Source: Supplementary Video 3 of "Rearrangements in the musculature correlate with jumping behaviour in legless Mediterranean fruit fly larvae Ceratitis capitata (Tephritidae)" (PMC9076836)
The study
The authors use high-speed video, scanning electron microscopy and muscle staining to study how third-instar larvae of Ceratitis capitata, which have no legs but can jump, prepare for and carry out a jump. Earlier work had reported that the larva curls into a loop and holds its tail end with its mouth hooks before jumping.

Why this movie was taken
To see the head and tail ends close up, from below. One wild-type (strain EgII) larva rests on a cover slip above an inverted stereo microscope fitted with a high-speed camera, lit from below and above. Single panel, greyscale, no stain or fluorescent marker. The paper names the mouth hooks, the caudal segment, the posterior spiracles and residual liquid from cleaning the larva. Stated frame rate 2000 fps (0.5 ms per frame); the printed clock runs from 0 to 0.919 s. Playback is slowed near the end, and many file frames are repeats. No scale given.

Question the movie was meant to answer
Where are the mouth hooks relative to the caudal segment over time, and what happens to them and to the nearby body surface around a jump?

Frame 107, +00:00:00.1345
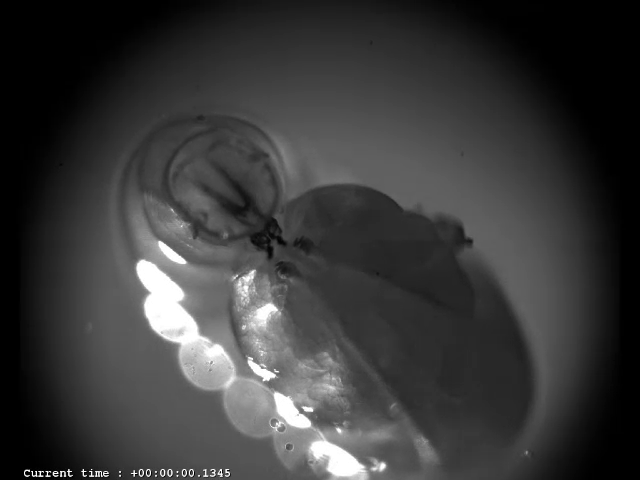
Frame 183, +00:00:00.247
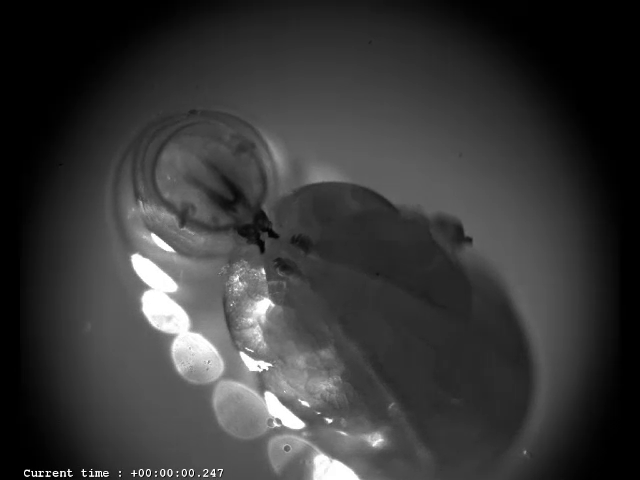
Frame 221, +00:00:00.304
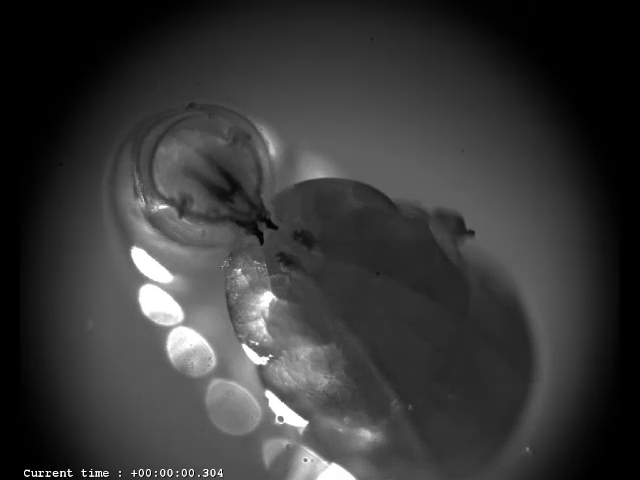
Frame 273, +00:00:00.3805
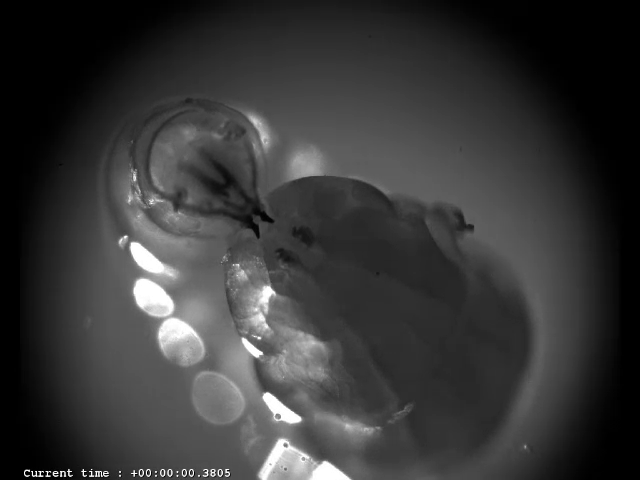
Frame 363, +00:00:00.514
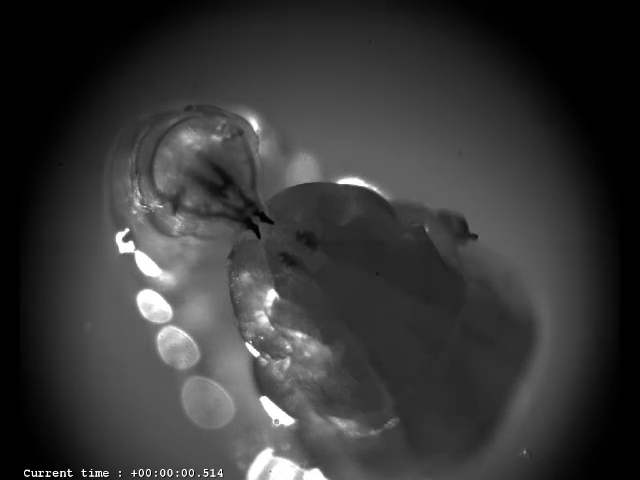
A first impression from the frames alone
The latch creeps along the tail for most of the hold, and little of that travel is recovered at release. The frames show the splayed hooks moving away from the posterior spiracles for about 0.8 s: quickly until about 0.38 s, slowly to about 0.90 s, then in a final quick step. The distance ends about three times its smallest value while the tips still overlap the tail. After release the spiracles jump back by only about a third of their own spacing. The background says only that the hooks hold the tail, which suggests a fixed catch. Inference: this is a slipping, friction-like latch whose travel to the rim could set when the larva fires. Slow cuticle flow between hooks and spiracles, or head tilt, could account for part of the widening.

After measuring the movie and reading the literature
Jumping maggot's mouth hooks creep before release
In the one filmed larva, the mouth hooks move steadily away from the breathing holes on the tail until the grip is lost and the larva jumps; the authors already describe this, and the film cannot show how much is hooks sliding over skin and how much is skin stretching.

What the film cannot settle comes first. Telling hooks that slide over skin from skin that stretches under hooks needs marks followed beneath the tips and through release, in several larvae. Here there is one larva and one jump, no marks, and compressed video. The other two movies do not resolve the contact (0 of 2).

What is seen is solid. The larva holds its tail with its mouth hooks, and the distance from hook tips to spiracles triples, from 19.7 to 58.8 px, over about 0.8 s. It grows at about 100 px/s at first, then at 20-40 px/s, with a pause near 0.877-0.901 s. It then gains 5.4 px in 12.5 ms and is nearly still for the last 2.5 ms before the hooks come free. Slowed playback makes that last interval look like a long standstill. Hook spacing and spiracle spacing both shrink, so some tilt or hook closing is included.

I tried to separate slip from stretch by following skin texture between spiracles and hooks. Early in the hold, texture near the hooks moved with them, as stretch predicts, though texture nearer the spiracles often moved less than uniform stretch would give. In the last burst it moved 0.12-0.45 of the hook motion, between the two predictions. Harder controls then undid the test: a strong ridge travelling with sliding hooks imitates stretch, and heavy compression makes stretch imitate sliding. I therefore assign neither phase.

The claim that little travel is recovered also lacks a proper measure. The spiracles jump by 38% of their spacing within 1 ms, but the nearby outline moves with them, and more distant tail marks move less. The tail end recoils in a graded way. This neither shows nor excludes recovery in the skin that lay under the tips.

The main point is published. The source paper describes slow gliding away from the spiracles, a raised fold, sudden slip over it, and a latch that may work by friction, like snapping fingers. Fig. 4A brackets the widening in this same larva, and the movie legend says the hooks slide and slip over the rim. The nearest other paper I opened describes beetle larvae released by lost grip on the ground.

What is left as new is small: a time course, the size of the spiracle recoil, and a fast step shortly before release in 1 of 1 larva. The step may qualify the authors' remark that no hook movement was seen prior to launch. Its cause, its role as a trigger and its generality are untested.

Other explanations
1. Sliding throughout, with a wrinkle or shadow moving ahead of the tips. For: the authors' reading; spiracle-to-outline distance barely changes across release (about 67-68 px at -18 px offset, 62 to 63.5 px at +12, up to 1 ms), so no shortening of the tail margin; a strong moving ridge reproduces the stretch-like texture. Against: burst texture moved 0.12-0.45, not 0. Likelihood 0.2.
2. Stretch or slow flow only, hooks fixed to one patch until release. For: early texture; hook imprints in the fold, Fig. 4D; heavy compression could hide stretch in the burst. Against: no clear recoil at q=0.25-0.55 in the first 0.5 ms (within about 2 px); patches at q=0.7, and many at 1 ms, could not be tracked. Likelihood 0.12.
3. Tilt or closing of head and hooks as the main cause. For: spacings fall 22 to 16 px (hooks) and 28.3 to 24.5 px (spiracles). Against: too small for a threefold change. Likelihood 0.06; likely as a contributor.
4. Playback or codec artefact as the main cause. Against: clock and image advance throughout. Likelihood <0.02. The apparent standstill at file frames 641-757 is mostly slowed playback, spanning only 2.5 ms.

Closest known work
PMC9076836 (source; opened): same larva, same widening, same slip over the rim, same frictional-latch reading. Left as new: a time course in one larva, the size of the spiracle recoil, and a late fast step before release.
PMC8769368 (opened in passages): jumping beetle larvae in which slip or release of the claws on the substrate starts the jump, with a mean 5.5 ms latch-decoupling phase. Same idea of release by lost grip; different animal and latch. Its review says Ceratitis anchors its mandibles on the anal plate, citing Maitland 1992 (not opened).
Other searches gave nothing closer by title and opening; those hits were not opened.

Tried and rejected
- Texture tracking to separate slip from stretch: looked decisive with clean synthetic controls, but failed with a strong moving ridge or heavy compression. Withdrawn as evidence for either.
- Spiracle jump-back as a measure of recovered hook travel: rejected. The nearby outline moves with the spiracles (spiracle-outline distance within about 1-2 px to 1 ms, then about 3-4 px longer at 821). From 757 to 761 the spiracles moved (3, 3-4) px, the top edge (1, 2), the far knob (0, 1); by 791, (5-6, 6-8), (4, 4) and (3, 2). The tail recoils in a graded way, not as one rigid piece. Skin under the tips was never followed.
- Patches across release at q=0.7: scattered values, scores about 0.6-0.8 or lower; no claim.
- Two bright surface spots gave implausible matches at 791 and were not used.
- Single-threshold outline: failed; replaced by axial profiles, unreliable where hooks or head cross the line.
- First patch test could include hook pixels at q=0.75; repeated in a check.

